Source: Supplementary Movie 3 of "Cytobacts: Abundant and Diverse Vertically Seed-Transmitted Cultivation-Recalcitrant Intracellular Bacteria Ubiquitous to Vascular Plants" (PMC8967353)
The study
The authors survey fresh shoot sections of about 100 genera of field plants by live bright-field microscopy, looking for bacteria inside plant cells, and compare this with culturing and with DNA sequencing of shoot tips, seeds and seed-embryos.

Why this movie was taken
It is a reference film made as a prelude to the plant work. It should show a pure culture of Micrococcus terrus, a bacterium isolated as an endophyte; no plant tissue is meant to be present. The other reference films show Klebsiella pneumoniae, Microbacterium esteraromaticum and Bacillus pumilus. Bright-field, apparently unstained, 100× oil objective (1000×); no fluorescent marker. Single panel, no scale bar. The printed clock runs from 00:00:00 to 00:00:20, read as about 20 s.

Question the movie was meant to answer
What size and shape are these cells under bright-field, and what movement, if any, do they show, for comparison with particles seen in plant tissue?

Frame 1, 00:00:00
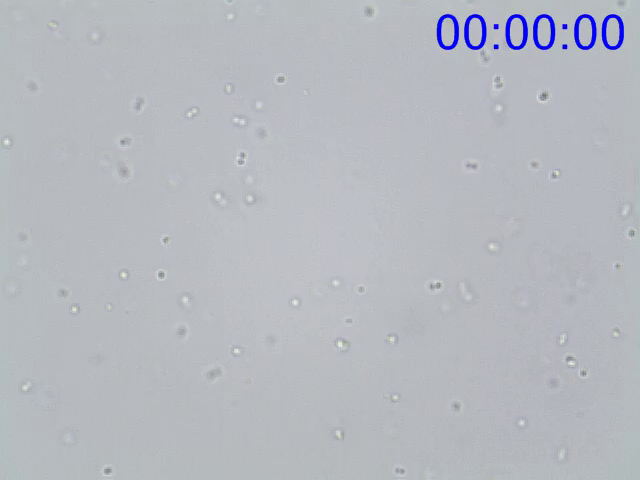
The system is a suspension of what should be pure Micrococcus terrus, a Gram-positive actinobacterium whose relatives are typically cocci of about 1 µm. A thick peptidoglycan wall keeps each cell rigid. After a septum forms, daughters often stay attached for a while, giving pairs and, where successive division planes are perpendicular, tetrads. The genus is generally described as lacking flagella, so free cells should move only by Brownian jostling and any fluid flow. For a 1 µm sphere in water, diffusion predicts net displacements of roughly a micrometre in a second and several micrometres over 20 s. The film tests whether these cells merely jitter and tumble this way or make directed runs, providing a reference for particles inside plant cells.

At the start the cells are sparse and well dispersed, mostly round singles and two-lobed pairs, with no large clusters. The pairs are probably daughters not yet separated, though no division is being witnessed. Unstained cells show only by refraction, so dark, bright and blurred ones are probably the same cell type at different depths, suspended through the liquid. A few elongated profiles are probably tilted or defocused pairs, but a short rod cannot be excluded. Without a scale bar, absolute size stays open, and one frame cannot show motility.

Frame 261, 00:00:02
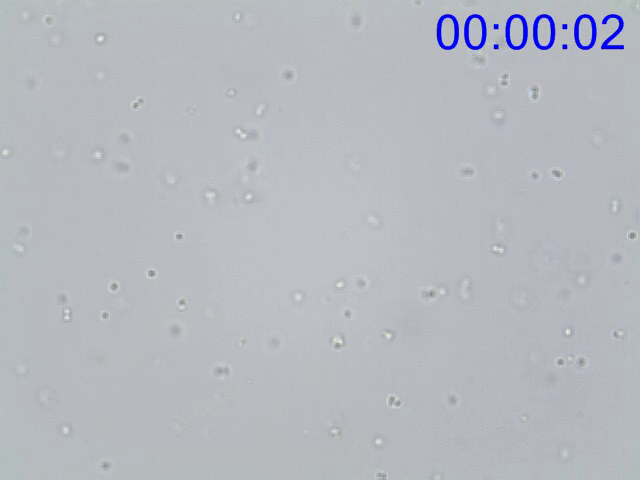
The cells are being jostled and turned by thermal collisions with water molecules, with no sign of swimming. Over about 2.6 s half of the traceable cells moved less than about one cell diameter and a few moved about two. Neighbours moved in different directions with little net shared drift, and no cell made a sustained run. An isolated 1 µm sphere would typically move nearer two diameters in this time, so drag on joined pairs, nearby glass or somewhat larger cells probably slows them. The motion fits a bacterium without flagella, though so short an interval cannot rule out rare motility.

Rotation also reveals cell arrangement. A dark, apparently single coccus at upper right opened into a two-lobed pair, its second lobe darkening over about 0.3 s, while a bright spot below it became lobed, round and two-lobed again. Growth and septation take far longer. The final snap between daughters can take only tens of milliseconds in Micrococcus luteus (PMC4999543), but a gradual or reversible opening fits pairs swinging away from end-on better. My earlier count of round singles was therefore too high. Other pairs turned without separating, so the daughters remain firmly joined. Several cells blurred or sharpened as they diffused through the focal plane, confirming that they are free in the liquid rather than stuck to the glass.

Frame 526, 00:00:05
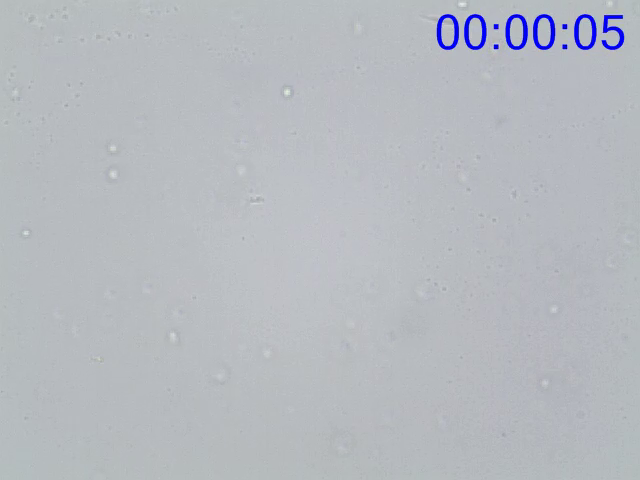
The cells keep tumbling and drifting without swimming; their near-disappearance is not a population change. Almost all the cocci brighten and then fade together within about a second, which individual diffusion or settling (typically well under 1 µm per second at this size) cannot do, so the focal plane has evidently moved. The same cells passing from dark to bright strongly supports my earlier reading that these are one cell type at different depths.

A single coccus in the upper centre stayed traceable, drifting under two cell diameters in about 3 s, as thermal motion allows. A pair right of centre looked nearly single, then two-lobed again, so it probably swung end-on while its daughters remained joined.

The fine specks now sharp, some in curved rows, are much smaller than the cells and are probably residue on a glass surface rather than bacteria. Few cells share that plane, so little attachment is evident there.

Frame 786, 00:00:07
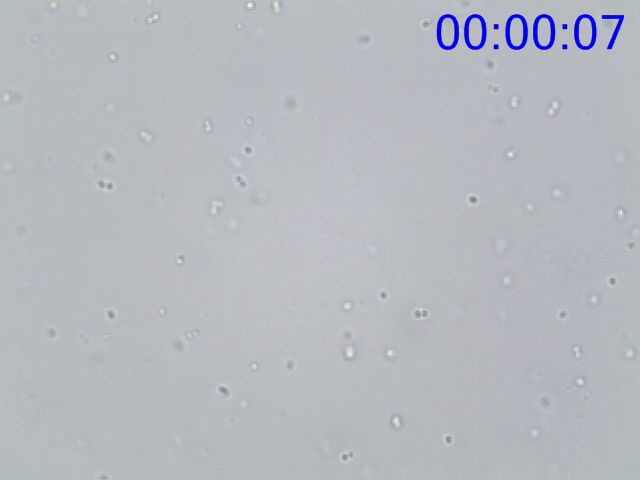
The cells remain a passive, non-swimming suspension, and their return within about 2 s is refocusing into the liquid, not growth or resettling. The coccus in the upper centre passes from bright to dark to blurred, reversing the earlier sequence, while drifting slightly less than two cell diameters. The fine specks all vanish together as the cells reappear, supporting my reading that they are residue on one glass surface.

Tumbling again changes apparent shape. A two-lobed cell right of centre becomes a round, dark single within about a second, probably by swinging end-on, and the lower of two neighbours on the left, nearly round before, now shows two lobes. No pair visibly separates, so the daughters are probably still held by shared wall. Singles and pairs dominate, with no clear tetrads. For comparison with particles in plants, a snapshot of round profiles would therefore undercount pairs. In the last second most traceable cells shift the same way, down the field, by nearly half a diameter, so a weak flow or stage drift now probably adds to thermal motion. No cell makes a directed run.

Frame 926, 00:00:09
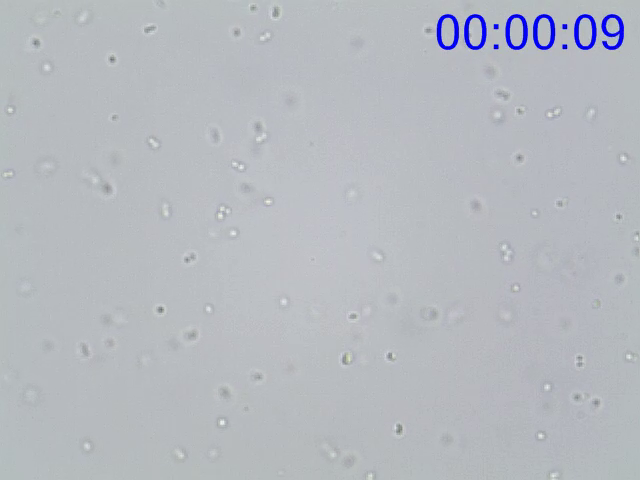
Some of the cells are joined in groups larger than pairs. A blurred body right of centre sharpens into a compact group of three or four cocci, and one in the left half resolves into at least three lobes. Neither formed here, because each was already present out of focus. The right-hand group holds together for about a second of jostling, which favours attached daughters over a chance overlap. They may be tetrads, left when successive septa form at roughly right angles and the wall does not split, so my earlier impression of only singles and pairs was limited by focus.

Many bright cells turn dark while dark ones blur, mostly in the first second, as the focus shifts again. The shared drift continues: most cells move the same way by around half to one diameter in 1.4 s, so slow flow or a stage shift still adds to the individual jitter. No cell makes a directed run.

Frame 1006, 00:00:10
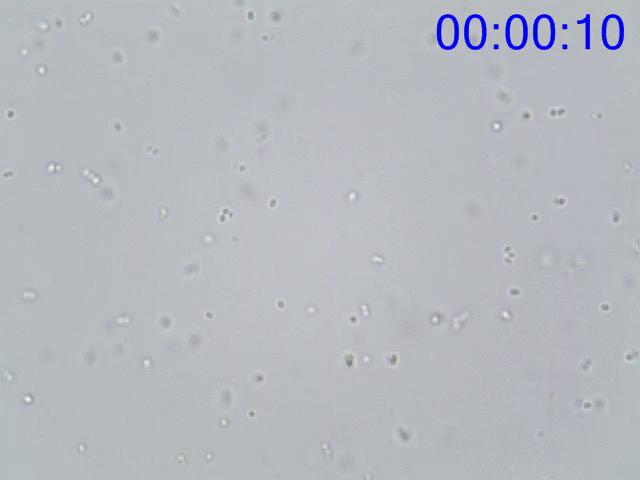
The cocci in the larger groups stay joined while thermal motion jostles them, which strengthens the case for daughters held by shared wall rather than chance overlaps. The group in the left half and the one right of centre each pass from bright to dark yet keep a compact arrangement of three or four lobes, so their lobes lie at nearly the same depth. These are probably incompletely separated products of successive divisions in different planes, though neither is a clear square tetrad.

A blurred body in the upper left sharpens into a row of about three lobes, either a short chain or a pair beside another cell.

Bright cells turning dark, dark ones blurring and blurred ones sharpening, most abruptly late in the second, again reflect refocusing through the suspension. Most traceable cells move about one diameter or less, by differing amounts, and none makes a directed run. Passive motion remains the best explanation, and no group forms or separates.

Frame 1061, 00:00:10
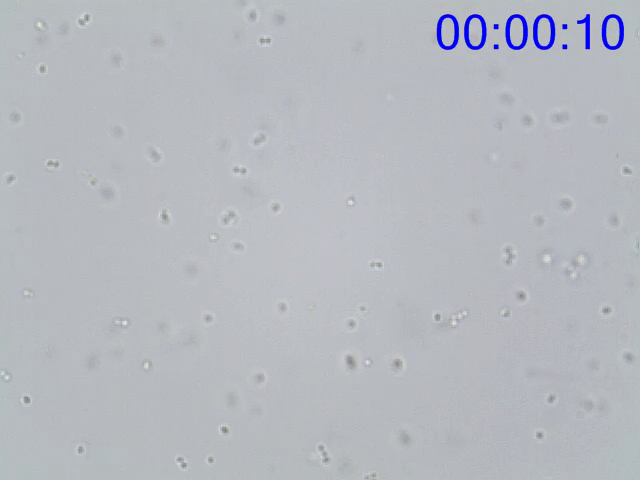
The cocci remain thermally jostled, joined groups, and a further cluster becomes readable. The blurred body in the lower right-centre sharpens into a bent row of about four cocci that keeps its angle for about half a second. The bend probably records successive divisions in different planes with incomplete daughter separation; in Micrococcus luteus, sisters that snap apart often stay hinged and build irregular clusters (PMC4999543), and a sticky wall could also hold neighbours together. The compact group above it keeps its lobes as it blurs, and no group splits.

A pair near the centre contracts to a small, single-looking dark spot as it passes from bright to dark, then reopens as two clear lobes, having drifted less than a diameter. Unstained cells lose contrast and look smaller near best focus, so it was probably a tilted pair crossing that plane, perhaps with some turning; closing and reopening is not what division would do.

The three-lobed row in the upper left stays aligned before fading unevenly, modestly favouring a tilted chain over a chance neighbour. Most cells share a small shift down the field, so slow flow or stage drift persists, but none makes a directed run.

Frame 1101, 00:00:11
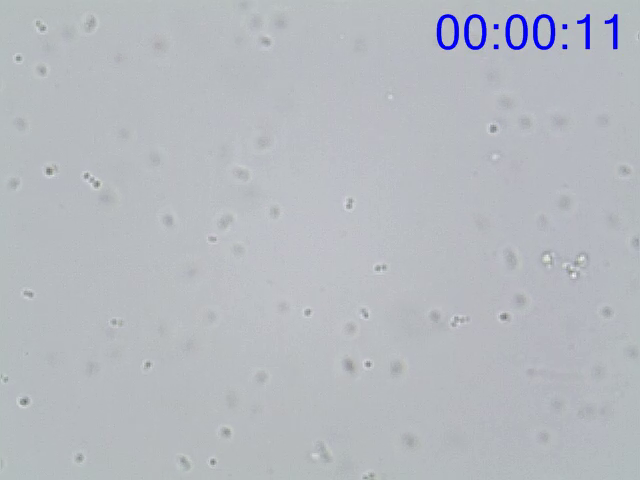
The joined cocci keep their arrangement through almost another half second of thermal jostling. The bent row in the lower right-centre passes from bright, through near-invisibility, to four dark lobes with its angle intact, strengthening the case for attached daughters. A faint row in the left half likewise sharpens into three aligned cocci, supporting a true short chain, probably from repeated division in one plane. The brief loss of contrast is a focus effect, not separation.

Individual cells still turn. The bright spot near the centre opens into a pair, while a clear pair at far left tilts until one lobe dominates, probably as its daughters reach different depths.

Many cells shift by about half a diameter, mostly the same way, yet the loose bright cluster at right barely moves. If it rests on glass, this favours slow fluid drift over stage movement; a larger, slower-diffusing aggregate is also possible. No cell makes a directed run.

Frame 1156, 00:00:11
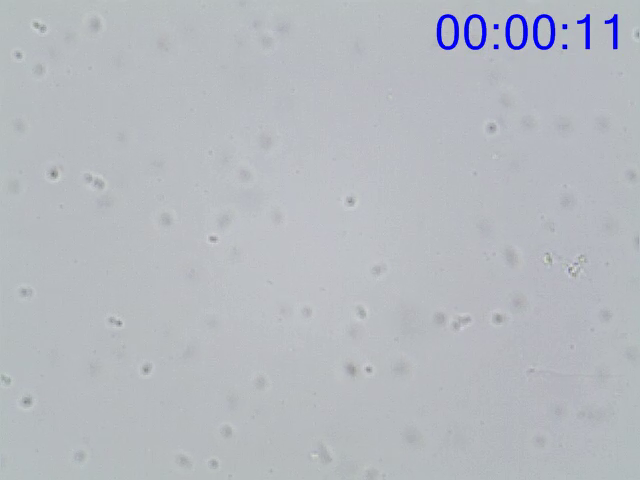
Thermal jostling continues on top of the slow shared drift. Most traceable cells moved about half a diameter or less in about half a second, and roughly seven in ten moved down the field at a similar average speed to before. Individual directions still vary: the dark cell just right of the bent row and the blurred one just left of it both shifted toward that row, which itself hardly moved. This is ordinary diffusion with weak drift and no directed run.

The loose cluster at right stayed put and sharpened along with a scratch-like line and fine specks, so it probably lies on or near glass. These specks are not those seen near 5 s, and the cells now blur dark where they then turned bright, so this is probably the opposite glass surface. The fixed marks favour my earlier suggestion that fluid, rather than the stage, carried the cells. The cluster's irregular fragments may be residue or attached bacteria.

The pair near the centre narrowed progressively to one dark spot, probably by tilting end-on again, though defocus contributes. As focus approached the glass, the bent row and the three-cell chain blurred but kept their outlines, and no daughters visibly separated.

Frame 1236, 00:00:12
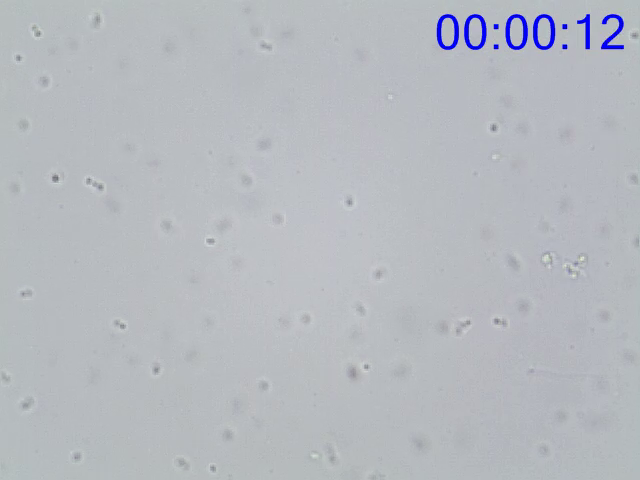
Thermal collisions are now turning the joined groups as whole bodies, which is further evidence for firm links between daughters. The bent row in the lower right-centre swings to a steeper angle while keeping its lobes together, and the pair at the upper left also turns without parting. The three-cell chain in the left half resolves into three distinct cocci with its line nearly unchanged. The dark neighbour to the right of the bent row sharpens into a two-lobed pair, probably daughters masked earlier by defocus or tilt rather than a new division.

One cell in the lower left drifts steadily by slightly more than one diameter in about a second, but nearby cells move less or in other directions. A displacement this short is within diffusion and is not a convincing run.

Most sharpening comes abruptly at the end, as focus returns to the liquid. The loose cluster at right brightens but keeps its place, supporting its attachment to glass; whether it is bacterial remains unclear.

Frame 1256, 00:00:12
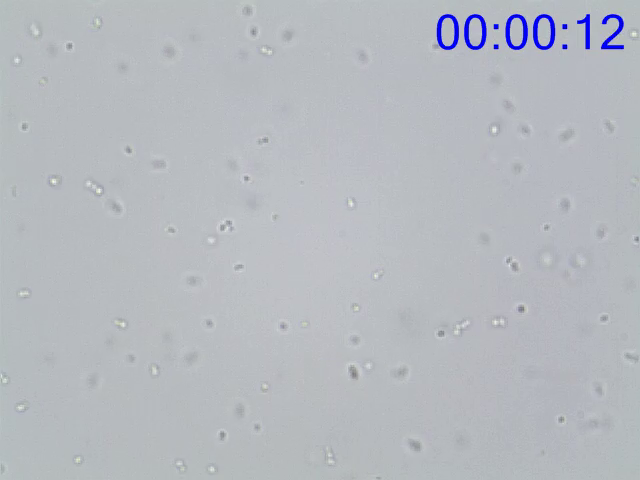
The cocci have stayed joined through more than a second out of focus, the best evidence so far for firm links. As the focus moves into the liquid within about 0.2 s, a blurred body in the left half, above the bright spot left of centre, sharpens into three or four cocci, and an elongated smudge just left of the loose cluster resolves into at least two unequal lobes. These are the same two compact groups seen near 10 s, carried slightly down the field. The second showed three or four cocci then, so some are probably hidden by tilt. Its smooth, elongated look while blurred weakens my early allowance for short rods. An upright body at the bottom centre shows about three lobes in a row. Incomplete daughter separation explains all three, with no division.

The bent row and its two-lobed neighbour turn bright with their lobes still together; the neighbour swings nearly level. Traceable cells move less than about a diameter in mixed directions, consistent with diffusion and no swimming.

The loose cluster fades to pale discs in place, along with the scratch-like line, while suspended cells sharpen. This further supports its position on or near the glass.

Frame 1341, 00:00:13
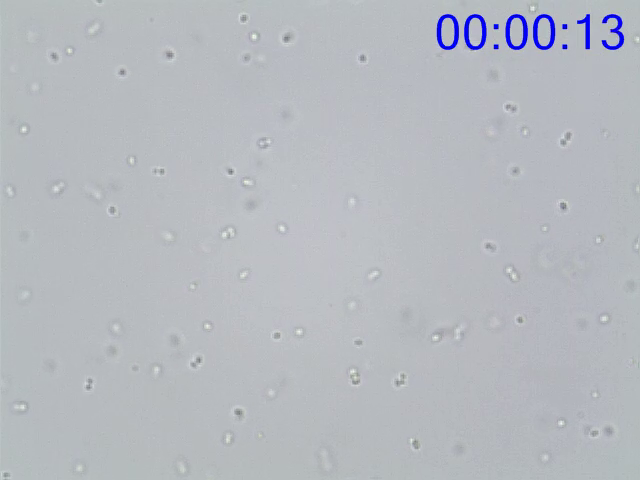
Joined cocci now show how easily they could pass for another shape. The pair below the centre of the field loses the notch between its lobes early in the interval and then resembles a smooth short rod, probably through defocus. The reverse happens elsewhere: several oblong blurs at upper right and in the left half sharpen into two-lobed pairs. This further weakens the short-rod reading, and means that shape in plant tissue should be judged across several focal planes.

Just below the centre, two neighbouring bodies, one blurred and one dark and compact, resolve into groups of about three or four cocci. Both were already present, so incomplete daughter separation is again being revealed.

Thermal tumbling continues: a pair left of the clock sharpens, keeps two lobes for about half a second, then looks single, probably swinging end-on. Most cells share a shift down the field of about half a diameter, some up to one, while others barely move, so weak flow is probably adding to diffusion. No cell makes a directed run, and no group visibly separates.

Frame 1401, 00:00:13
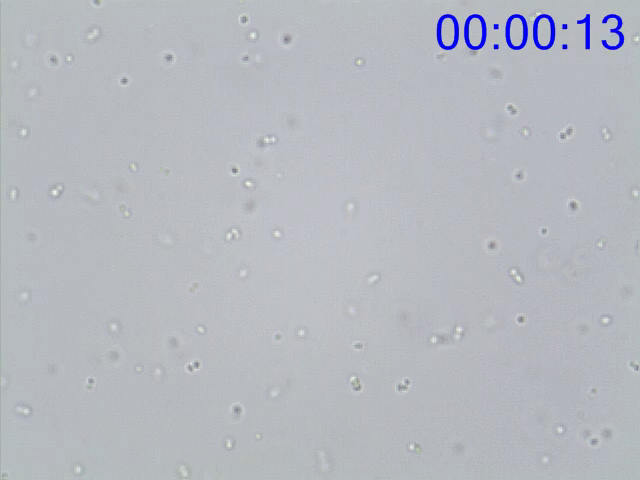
Thermal motion now shifts individual cells in depth as well as sideways, adding to the focus changes stressed so far. In the upper centre, the pair left of the clock that had just swung end-on still looks single and turns from dark to bright late in the interval, while a neighbour to its left stays dark. At right, above the loose cluster, a small bright cell does the opposite. A focal shift alone should affect cells at similar depths alike, so these opposing changes suggest independent diffusion by a micrometre or less, though tilting could contribute.

Pairs also tumble with their daughters still joined. The dark pair left of the loose cluster turns into a single-looking spot partway through, probably by swinging end-on, while two pairs below the clock rotate and keep both lobes. The group of three or four below the centre turns as one body, again favouring attached daughters.

In the left half, a dark cell moves about one and a half diameters and comes to look faintly two-lobed. That displacement is within diffusion, and no cell makes a directed run.

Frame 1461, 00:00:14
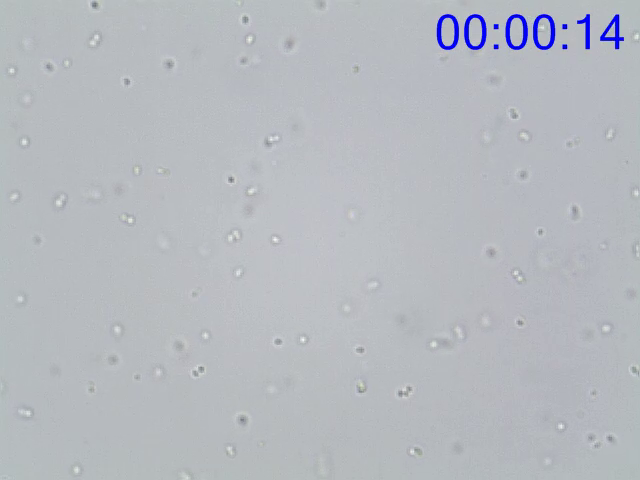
Thermal jostling continues on a weak shared drift that persists from the preceding seconds. Many cells shifted down the field by roughly half to one diameter, while some suspended cells and the loose cluster at right barely moved. That favours slow, uneven fluid flow added to diffusion, and no cell makes a directed run.

The joined groups tumble as units. Of the two groups below the centre, the right one opens to show three clear lobes while the left one narrows, as expected if compact clusters turn face-on and edge-on. At right, above the loose cluster, a round dark cell lengthens into what looks like a tilted pair. No daughters visibly separate.

At upper right, a dark pair holds its form for most of the interval, then abruptly becomes two small, faint dots. A walled coccus cannot shrink that fast, so it has probably passed near best focus, where unstained cells lose contrast. Apparent diameter is therefore an unreliable measure of cell size here, and would be for particles in plants.

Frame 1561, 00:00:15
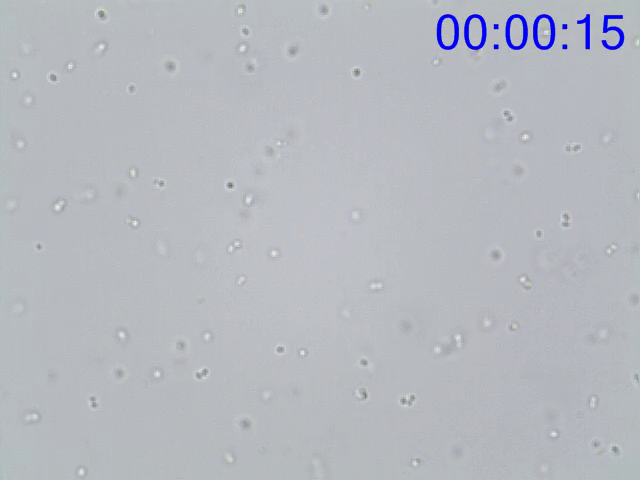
The cells keep being carried slowly by the fluid while thermal collisions turn them. Most drift down the field by roughly half to one and a half diameters, unevenly and with small sideways differences, while the loose cluster stays put, again favouring weak flow over stage movement. No cell makes a directed run.

The pair at upper right that had shrunk to two faint dots steadily returns as two clear dark lobes, supporting passage through best focus rather than real shrinkage. The dark body above the loose cluster resolves into an upright pair, confirming my tilted-pair reading. The three-lobed group below the centre keeps its lobes as it drifts.

A useful contrast appears left of the upper centre, where a dark blurred cell beside a bright pair moves gradually away while the pair stays together. It was probably a chance neighbour at another depth, not a separating daughter, so closeness in one frame does not prove attachment, whereas keeping the same arrangement over time supports it.

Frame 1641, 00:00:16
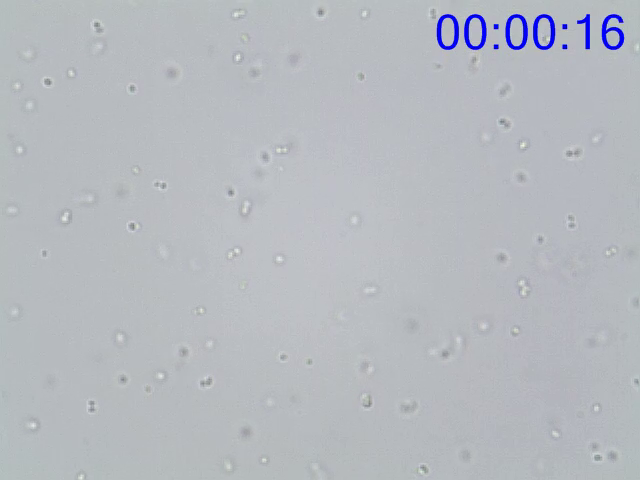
Thermal rotation keeps exposing daughters that one view hides. In the upper left, a compact dark cell opens into a tilted pair within about a second. Just left of the loose cluster, the compact bright group, lately showing only two lobes, again shows three, so at least one of the three or four cocci seen near 10 s had been hidden by tilt or defocus. Conversely, the upright pair at lower right comes to look single. Such changes run in both directions and unfold over several tenths of a second, as tumbling would, whereas division could only add daughters.

Left of the upper centre, the dark neighbour edges further from the pair, whose two lobes stay together, strengthening my chance-neighbour reading. The three-lobed group below the centre blurs late as one body, probably leaving focus rather than breaking up.

Most cells drift down the field by about half to one diameter, some slightly more, while a few barely move and the loose cluster stays fixed. Weak flow plus diffusion still explains this; no cell makes a directed run.

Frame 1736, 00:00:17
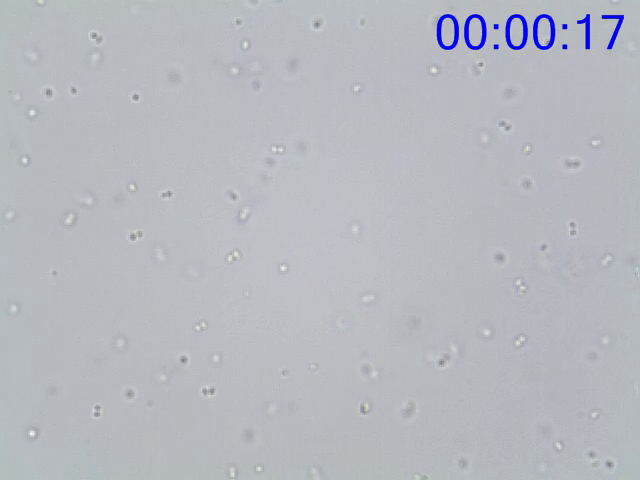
Thermal rotation again exposes attached daughters. In the left half, a dark coccus with only a faint neighbour opens within about a second into a clear, level pair; that faint partner was present from the start, so tilt, not division, exposed it. The round bright cell below the loose cluster also becomes two-lobed, its second lobe emerging over several tenths of a second, as rotation or refocusing would show it. The group just left of the loose cluster keeps three lobes throughout, supporting my reading of a third coccus hidden earlier by tilt or defocus.

The dark cell near the upper-centre pair now moves back toward it, after edging away before, while the pair's lobes stay together. This reversal suits two independently diffusing neighbours better than separating daughters.

At the top, right of centre, two dark singles turn bright, while a bright one at upper left turns dark, so individual depth, probably with some focus shift, still varies. Many cells drift down the field by about one diameter and one by roughly two, while several at right barely move. Uneven flow plus diffusion still suffices, with no directed run.

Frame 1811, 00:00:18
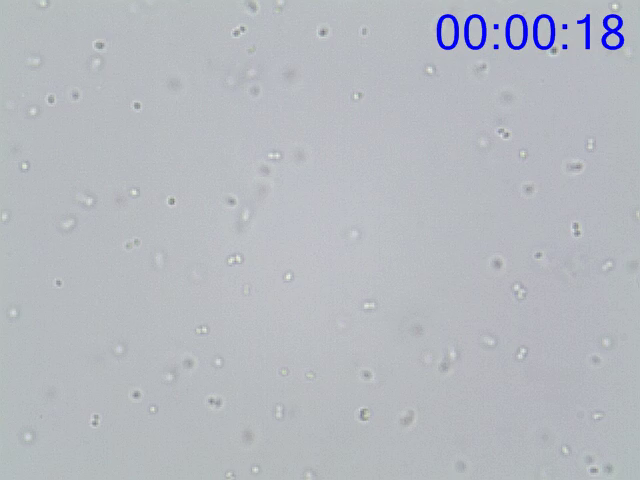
Thermal rotation can hide one daughter and expose another within a second. In the left half, a level dark pair closes to a single-looking coccus early in the interval, probably by swinging end-on, and its hidden daughter then shows for a moment as a bright spot at its side. The neighbouring pair that had just opened stays two-lobed and only fades late, near best focus. Just below and right of the centre, an oblong bright body sharpens into two lobes, again weakening the short-rod reading.

The upper-centre body that looked single becomes half bright and half dark, and keeps this form for about half a second. It is the one that showed two lobes near 13 s, so it is most likely a tilted pair whose daughters lie at different depths. The group just left of the loose cluster now looks compact, with at least three and perhaps four lobes, so it may be an imperfect tetrad.

The upper-centre pair and its dark neighbour kept roughly the same spacing, so shared flow can briefly make unattached cells look linked. Many cells drifted down the field by about one diameter, with less movement among several at right and no directed run.

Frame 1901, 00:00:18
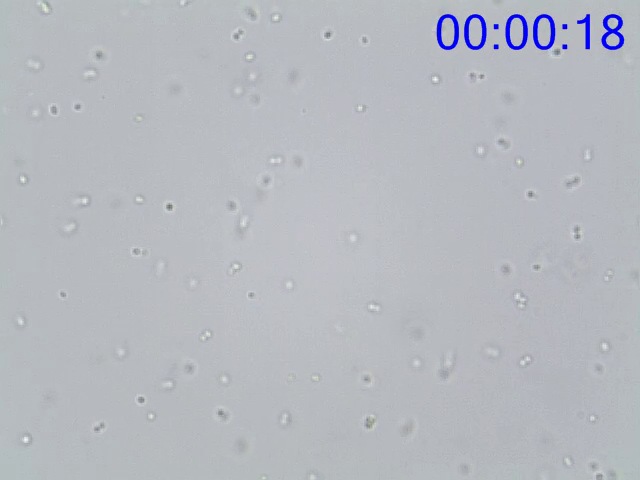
Thermal collisions keep rotating the cocci with their daughters attached. In the left half, two bright, nearly level bodies swing to steep tilts, the upper one early and the lower one about halfway through. The upper is the compact group that showed three or four cocci near 10 and 12 s, so its two-lobed view hides at least one; the lower is a pair that keeps both lobes. The upper body then shows one dominant lobe, as does a dark pair in the lower left-centre, probably because a daughter has tipped out of focus. The half-bright, half-dark body near the bottom centre keeps that mixed contrast throughout, which suits joined cells held at different depths.

Between the two rotating bodies, a small pale cell nearly vanishes, alternates between bright and dark, and ends as a dark dot. It is probably hovering near best focus, again showing that contrast and apparent size do not identify a cell type.

Most cells drift down the field by about half to one diameter and a few by nearly two, while two pairs near the centre move less and the loose cluster stays fixed. Uneven flow plus diffusion still suffices. No cell makes a directed run, and no group visibly separates.

